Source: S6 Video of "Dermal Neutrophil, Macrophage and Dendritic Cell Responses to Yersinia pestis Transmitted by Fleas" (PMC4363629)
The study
The authors let fleas feed on the ears of anaesthetised mice and use intravital confocal microscopy to film host cells and plague bacteria in the skin soon after the bite.

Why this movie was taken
It is the example of a bite site judged by eye to hold "high" numbers of bacteria (roughly thousands). A LysM-eGFP mouse was fed on for 50 min by 2 fleas blocked with Y. pestis pMcherry (a strain lacking the virulence plasmid). Green: eGFP, bright in neutrophils, dim in macrophages. Red: mCherry bacteria; hairs and hair follicles can also show as red autofluorescence (noted for a related figure). Blue: Sytox Blue, nuclei of damaged cells, marking the bite; shown only in the first few seconds. Single panel, 20x objective, Z stacks every 2 min for 4 h, starting about 15 min after feeding. Elapsed time is printed at lower left in later frames (days, h:min:s). No scale bar.

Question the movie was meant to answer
What, if anything, do the green cells and the bacteria do at and around the bite site over the hours after feeding?

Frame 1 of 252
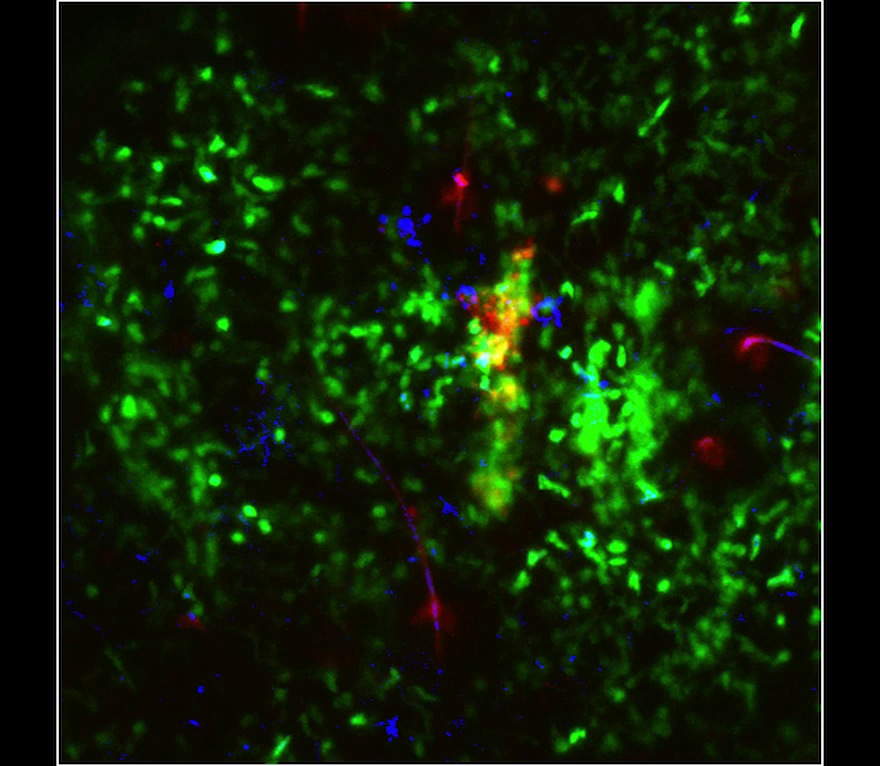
This is living ear dermis shortly after blocked fleas probed it and regurgitated *Y. pestis* into the wound. LysM-eGFP marks the two main phagocytes: neutrophils, which are bright and normally travel in blood until damage and microbial signals draw them out of vessels, and resident macrophages, which are dim and mostly stay put. The movie tests whether these cells converge on the deposit, and whether the bacteria stay, spread or are taken up.

The bacteria sit in one dense, irregular mCherry deposit with smaller patches trailing from it, as expected if mouthparts released them along a narrow track. Sytox Blue labels damaged nuclei around the deposit, supporting this as a bite site, though scattered label elsewhere, including on hairs, makes it an imperfect guide. The isolated mCherry-channel shafts and their bases are hairs and follicles.

The response already seems under way: bright eGFP cells overlap the deposit and crowd into a second dense group beside it, while dimmer, probably macrophage, cells are spread through the surrounding dermis. Feeding lasted 50 minutes, so early recruitment had time to begin. A small patch of damaged nuclei also lies at the second group's upper edge, so probing probably injured tissue there too, although neutrophils leaving or pooling in a vessel could still contribute. Overlap of eGFP and mCherry shows proximity, but in a Z stack does not prove ingestion.

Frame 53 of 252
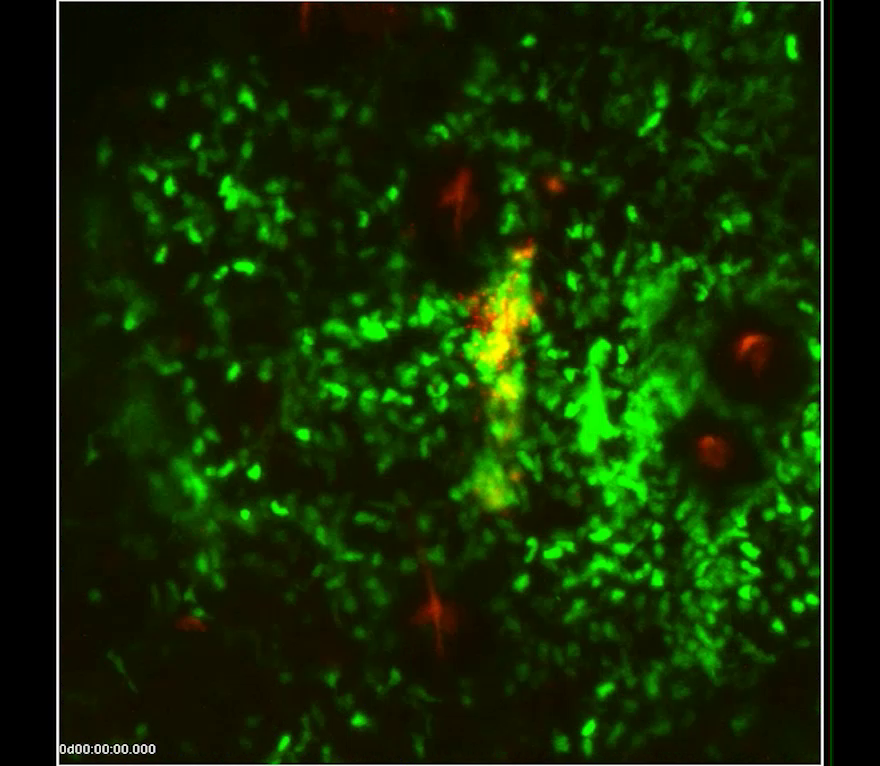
The neutrophils are crawling through the dermis while the bacterial deposit stays where the fleas left it. The opening image was a held still, and the time-lapse clock only now reads zero, so this is a jump of unknown, probably short, length. In that gap most individual bright eGFP cells took up new positions, as expected of motile neutrophils. More compact bright cells now lie in the dermis beside the deposit and beyond the second cluster. That fits continuing recruitment, but a change in display or imaged depth could also make cells look more numerous.

The mCherry deposit keeps its outline and trailing patches, so the bacteria are not visibly dispersing; eGFP still overlaps it closely. The second eGFP cluster persists with no obvious mCherry of its own, so its cause remains open. Motile cells stay out of the rounded zones around the follicles, probably epithelium and glands. Sytox Blue is simply no longer displayed, so its absence does not mean dead cells were cleared.

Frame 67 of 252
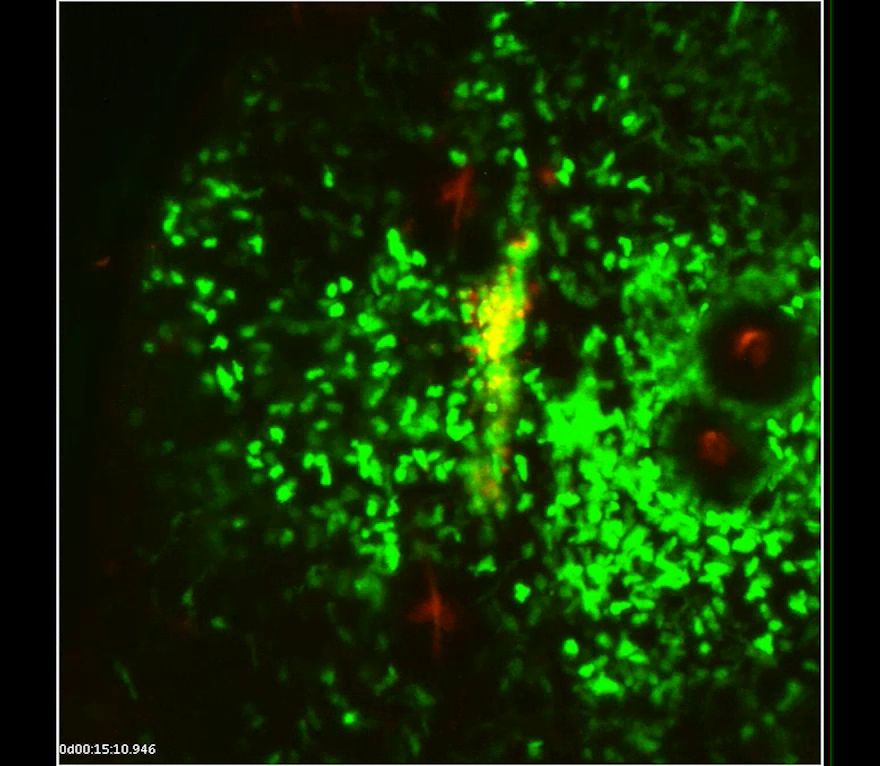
The neutrophils are massing beside the bacteria, and most heavily where there is little visible mCherry. Over 15 minutes, scattered bright cells between the second cluster and the nearby follicles become a crowded field, and between about 6 and 9 minutes the narrow cluster itself widens into a lobed clump. This resembles neutrophil swarming, in which early arrivals release attractants such as LTB4 that draw in others. The trigger is probably tissue damage from probing, or bacteria too few or too deep to see; a vessel supplying cells remains possible.

On the deposit's other side, bright cells also gather closer while the outlying dermis empties, suggesting inward migration. The far edge darkens altogether, however, so a shift in imaged depth may contribute; the fixed follicles argue against sideways drift.

The dense core of bacteria stays in place and barely dims, but the patch at the deposit's lower end loses nearly half its mCherry. Those bacteria may be being removed, or that end may be sinking out of the imaged depth, since its eGFP haze also thins. eGFP increasingly covers the dense upper part, so neutrophil contact is uneven, and uptake is still unproven.

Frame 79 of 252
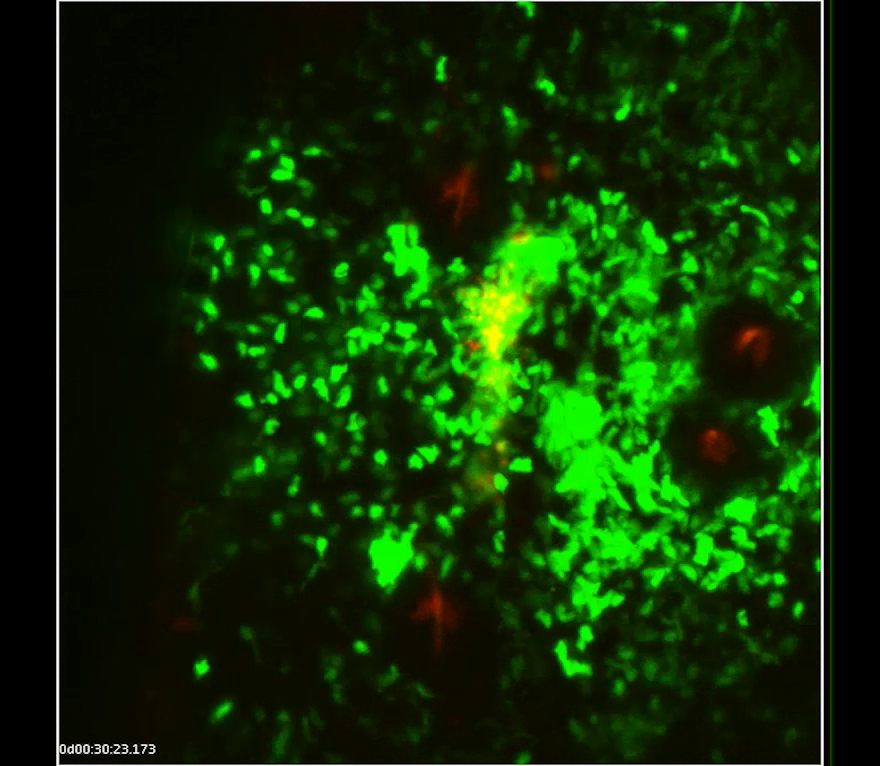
The neutrophils are now swarming at several separate points rather than spreading evenly over the bacteria. Beside the lower hair, a few loosely grouped cells at 15 minutes draw in neighbours and fuse into a compact clump by about 24; a smaller one tightens beside the upper hair. The deposit's upper end changes later and faster, gaining a solid eGFP mass mostly between 24 and 30 minutes. In the crowded field near the follicles, cells lengthen and line up as the clump beside them grows, consistent with polarised, directed crawling. Several local foci favour attractant relay between neutrophils over pooling in one vessel. Each may mark probing damage or unseen bacteria, though the hairs' proximity could be incidental.

The deposit's dense core stays put, but its lower end becomes fainter and patchier. Bacteria there may be engulfed, killed or carried off, but eGFP haze fades with them, so a change in depth remains possible.

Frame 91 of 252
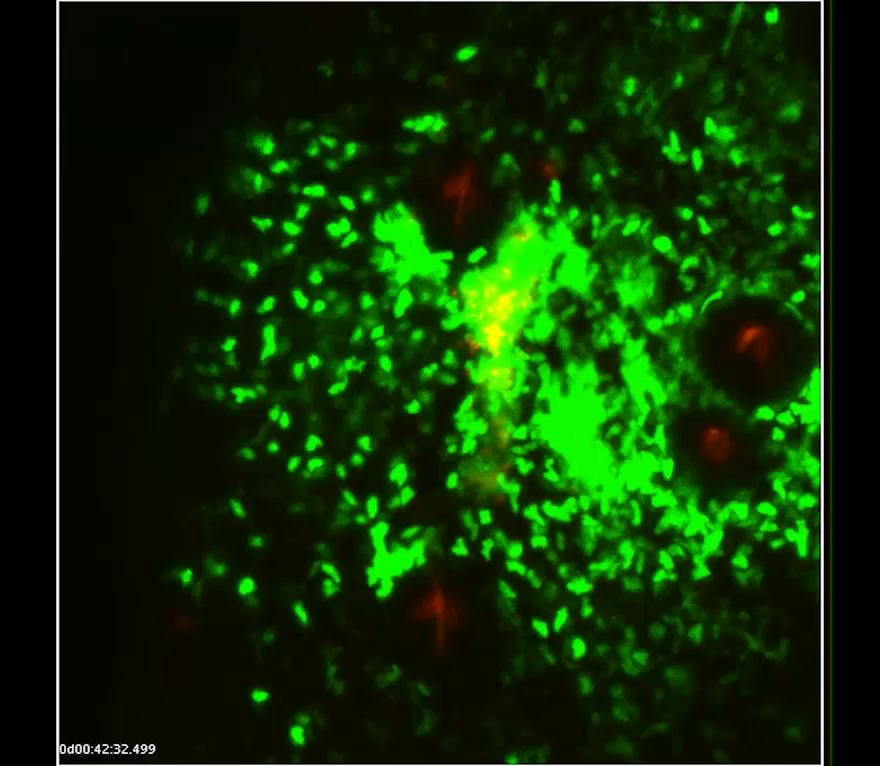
The neutrophil swarms now diverge: the large ones consolidate while a small one loosens. The biggest, beside the deposit, merges its lobes into one solid mass, mostly after 33 minutes, as the crowded field below it thins into separate cells. Those neighbours have probably joined it, though some may simply have dispersed. The clump beside the upper hair also grows and extends toward the deposit. The clump beside the lower hair, compact at 30 minutes, becomes ragged from 33 onward. In other tissues, small swarms are often transient, dissolving when their attractant signal is not sustained, which may be happening here.

At the deposit, neutrophils spread from the upper end over more of the dense mCherry core, and some gather along its lower track. The bacteria still hold their position, and faint mCherry persists at the lower end, so the earlier fading there has not become steady clearance. Many neutrophils keep moving individually through the surrounding dermis, so recruitment into swarms remains selective.

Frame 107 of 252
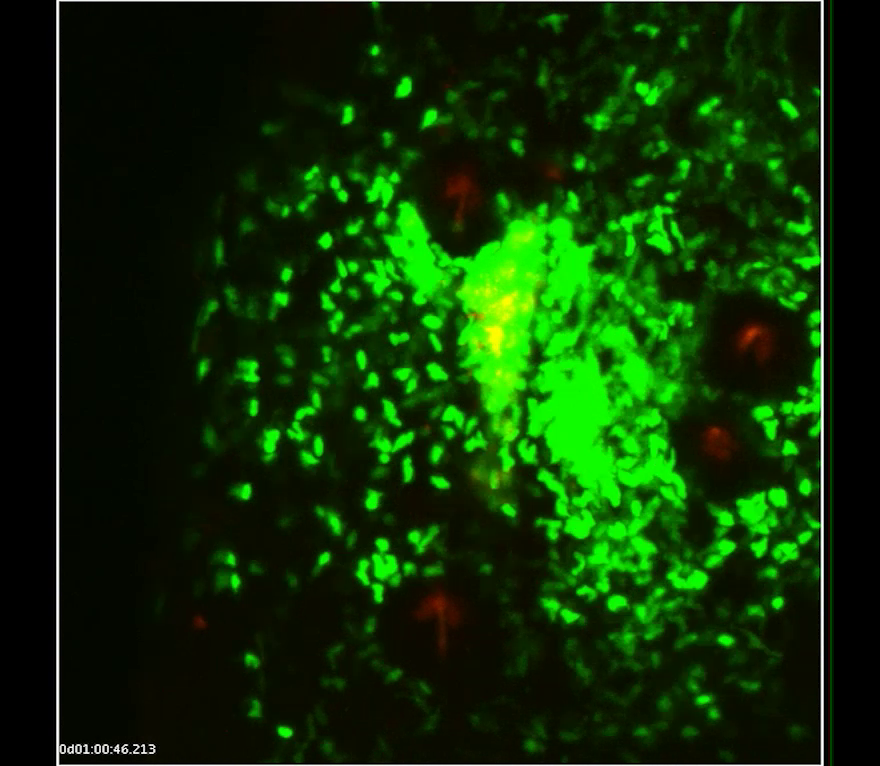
The neutrophils keep their two main swarms going while a new one forms and dissolves within about ten minutes. Below the largest clump, loosely spaced cells draw together by 49 minutes, form a compact knot by 52, then loosen by 58 into a crowd reaching up to that clump. Probably its local attractant signal faded or was outcompeted by the stronger neighbouring source; neutrophils can also desensitise to their own attractants, which limits swarms in other tissues. The lower-hair clump tightens again at 45 to 49 minutes before breaking into separate cells, so its earlier raggedness was not steady dissolution.

At the deposit, neutrophils pack into a continuous tapering mass over the core and part of the lower track, and a thin band of cells along the follicle edge links it to the upper-hair clump. A few cells gather at the faint lower end. The dense mCherry core remains in place, so an hour of crowding has neither visibly cleared nor dispersed most bacteria.

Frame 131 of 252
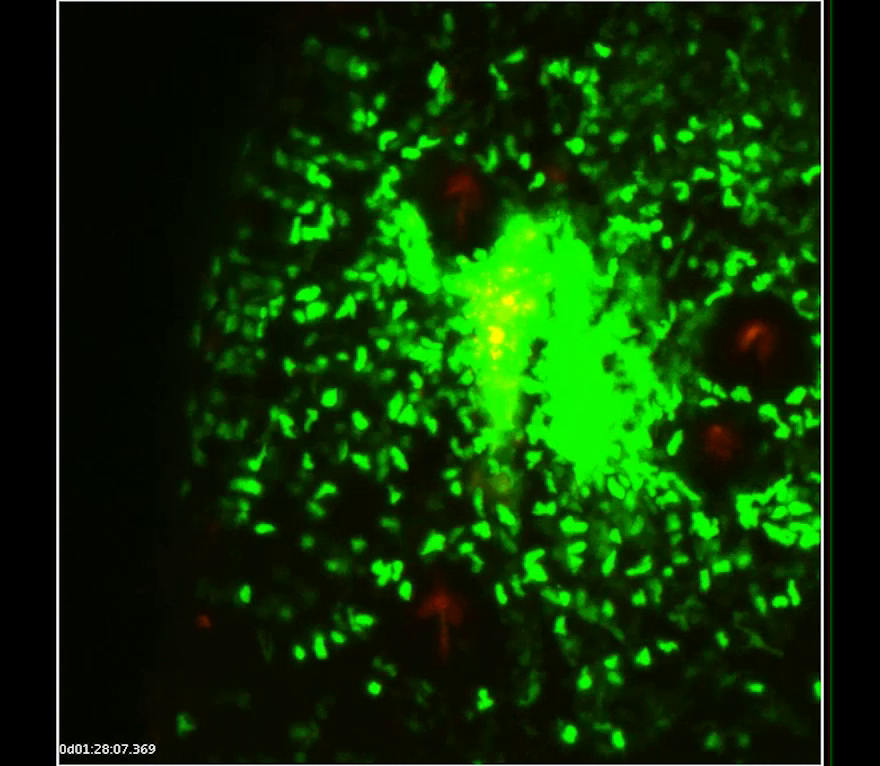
The neutrophils are consolidating their strongest swarms into one while weaker foci lose out. The mass beside the upper deposit and the largest clump, still separated by loosely packed cells at 61 minutes, close most of the gap by about 73 and remain one continuous mass at 88. Meanwhile the crowd below thins, mostly by 70 minutes, and the lower-hair clump breaks into single cells. Probably neighbouring attractant fields overlap and capture nearby cells, though some may simply have left. A separate cluster beyond the smaller of the two follicles near the swarm tightens around 76 to 79 minutes and is still there at 88, so foci still form away from visible bacteria.

Across the deposit's other side, individual neutrophils remain plentiful well out into the dermis, so swarming has not exhausted the supply; continued recruitment probably replaces cells that join.

The brightest mCherry spots in the core hold position under the neutrophils, and the lower end stays faint, with cells passing through rather than settling. Most bacteria are therefore still not visibly cleared or carried away.

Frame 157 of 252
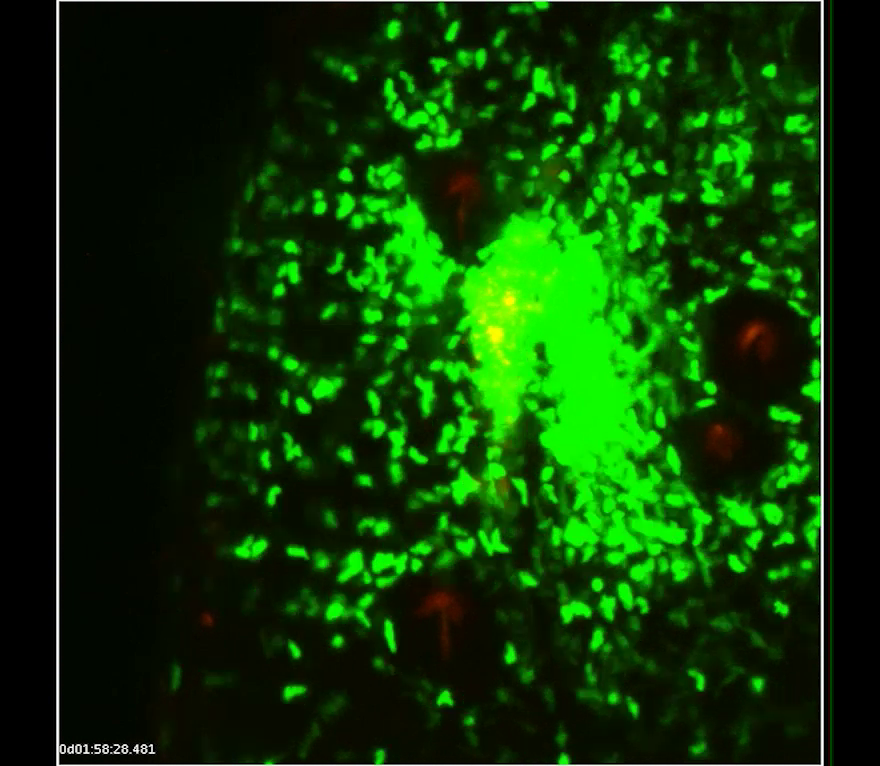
The neutrophils sustain the merged swarm while a new crowd builds along its lower margin. Cells below the mass stay loosely spaced until about 97 minutes, draw into small groups by 103 to 106, and by 118 form a broad crowd pressed against it. This crowd lies mostly between the mass and the place where a knot stood around 50 minutes, so attractant spreading from the large swarm probably drives it, though damaged tissue or hidden bacteria could contribute. The cluster beyond the smaller follicle largely scatters by 94 to 97 minutes and regroups only loosely.

Individual neutrophils remain plentiful all round, so continued supply probably offsets joining. The straight dark lane under the deposit may be a hair's shadow rather than tissue that cells avoid.

The two brightest mCherry spots stay put, and faint mCherry persists at the lower end with a few neutrophils around it. At the core's margin facing the swarm, however, a few small specks now reach into the eGFP mass, which could be bacteria beginning to be carried outward or a deeper layer coming into view. Nearly two hours in, there is no bulk clearance.

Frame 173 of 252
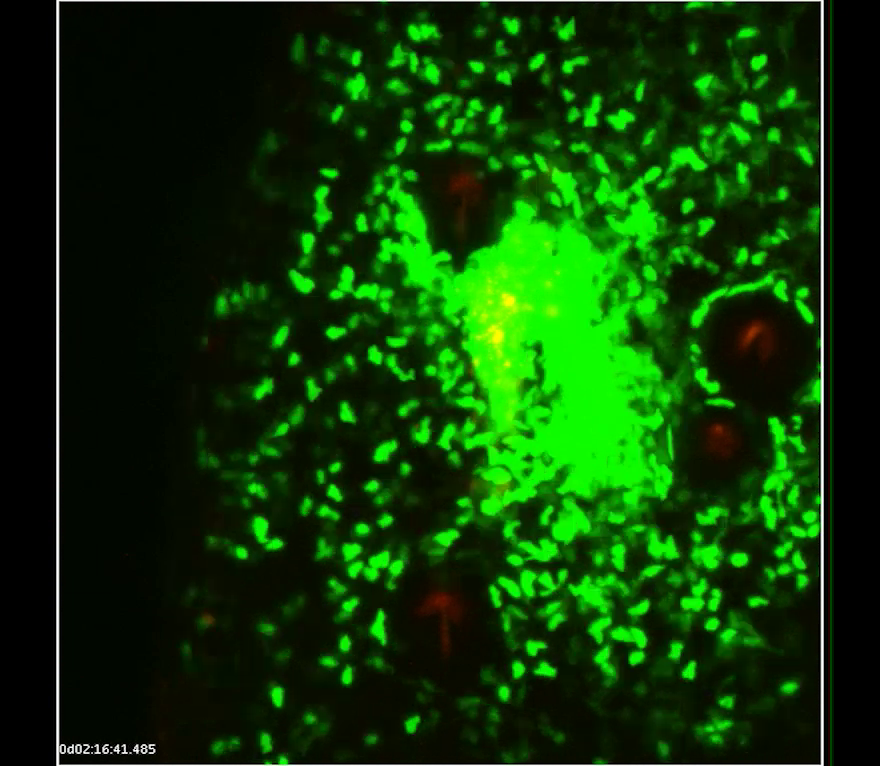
The neutrophils close in around the bacterial deposit while the crowd below the swarm loosens. That crowd splits into small groups by about 121 minutes and loosens further by 130. Between about 133 and 136 the swarm fills most of the slot beside the core, and cells press together over the faint lower mCherry that they had mostly been passing. Attractant from the large swarm probably outcompetes the lower site, though some of those cells simply disperse. Neutrophils also now occupy the upper part of the dark lane, so a fixed hair shadow explains it less well.

Around the large follicle, elongated neutrophils form an increasingly continuous arc from about 127 minutes, probably crawling along its sheath or surrounding vessels.

A small part of the bacterial deposit is now displaced. One bright mCherry spot at the core's edge separates after about 121 minutes and by 136 sits about one neutrophil length away, inside the neighbouring swarm, while the two brightest core spots hold still. That sideways step is hard to explain by a change in depth; a neutrophil probably carried the bacteria or crowding cells pushed them. Other specks appear near the core's upper end, but most of the deposit stays where it was.

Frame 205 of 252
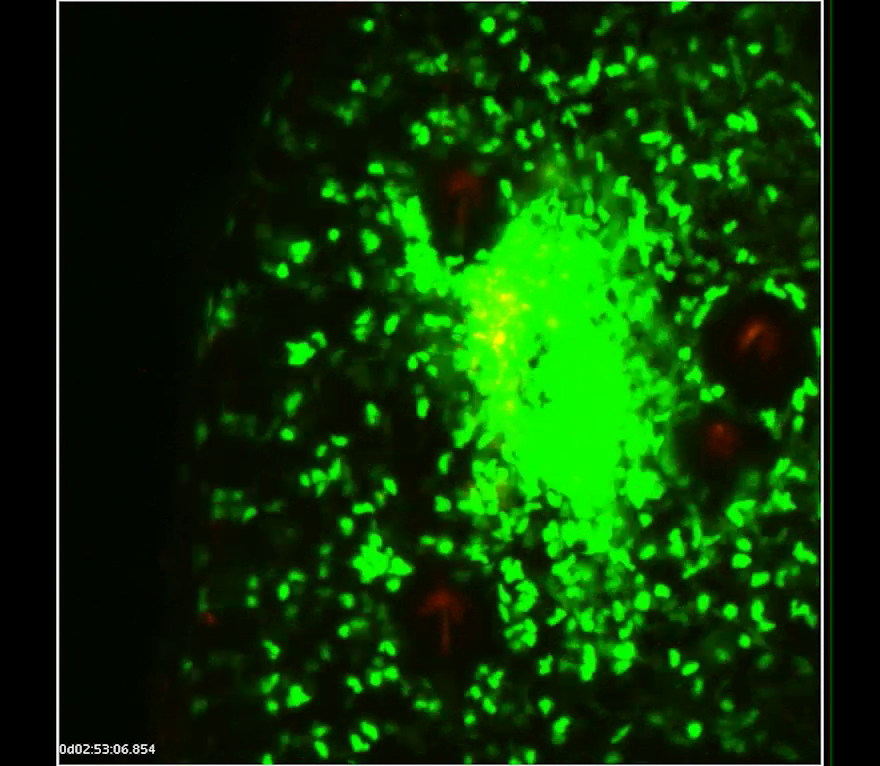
The neutrophils keep remodelling the merged swarm, and closure around the deposit proves reversible. Between about 142 and 158 minutes, cells loosen over the lower mCherry and a gap reopens beside the core; by 163 to 173 they have packed most of it again, leaving small holes. Probably cells continually join, shift and leave while a lasting attractant source holds the mass together.

Smaller groupings still come and go. Neutrophils line the edge of the lower-hair follicle as a strip by 158 minutes, then separate; others beside that follicle draw into a compact knot by 167 that persists at 173. The arc around the large follicle fragments, suggesting transient crawling. Individual neutrophils thin out somewhat across the deposit's other side, so joining or dispersal may now outpace replacement there, although imaged depth could contribute.

The displaced mCherry spot now stays inside the swarm, as if its carrier had stopped or the bacteria had lodged there. Several smaller specks scatter near the core's upper end by about 145 to 157 minutes, so neutrophils are probably redistributing a few bacteria over short distances. The brightest core spot stays put and the faint lower end persists, so nearly three hours of crowding has not visibly cleared or dispersed the main deposit.

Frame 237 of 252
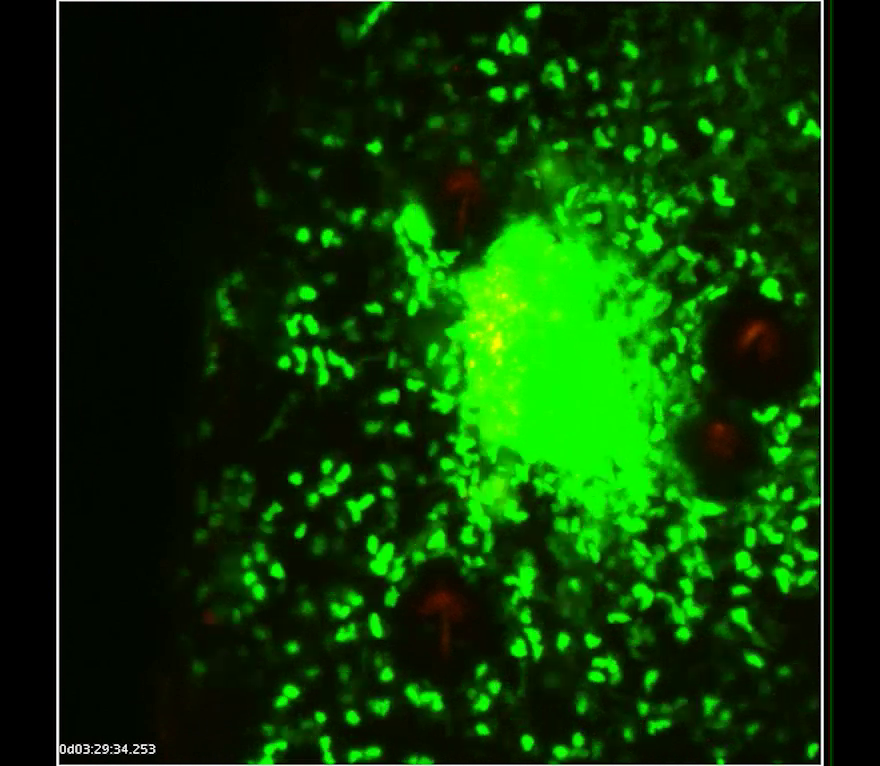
The neutrophils are condensing the main swarm into a more compact, continuous mass while its surroundings thin. The gap beside the bacterial core widens again until about 185 to 188 minutes, then is filled by about 194 to 197, so closure has now reversed and recovered more than once. That favours constant turnover of cells around a lasting attractant source.

Below, the dense crowd breaks up from about 191 minutes, leaving a sparse zone between the swarm and the lower-hair follicle by 209. Some of those cells probably joined the mass and others dispersed. The knot beside that follicle remains compact through 191 minutes, then scatters by 203, another short-lived focus. The upper-hair clump tightens at its far end as its link to the main swarm loosens.

The bacterial core now looks like many separate spots rather than a solid patch. One of its two long-lived bright spots has faded, and fresh spots appear along the track below it by 203 to 209, within tightly packed neutrophils. This could be bacteria divided among cells and moved short distances, or a shift in imaged depth. Neutrophils also cover most of the faint lower end. Bulk clearance is still not evident, but retained mCherry cannot show whether bacteria are alive, and dense eGFP may mask weak signal.

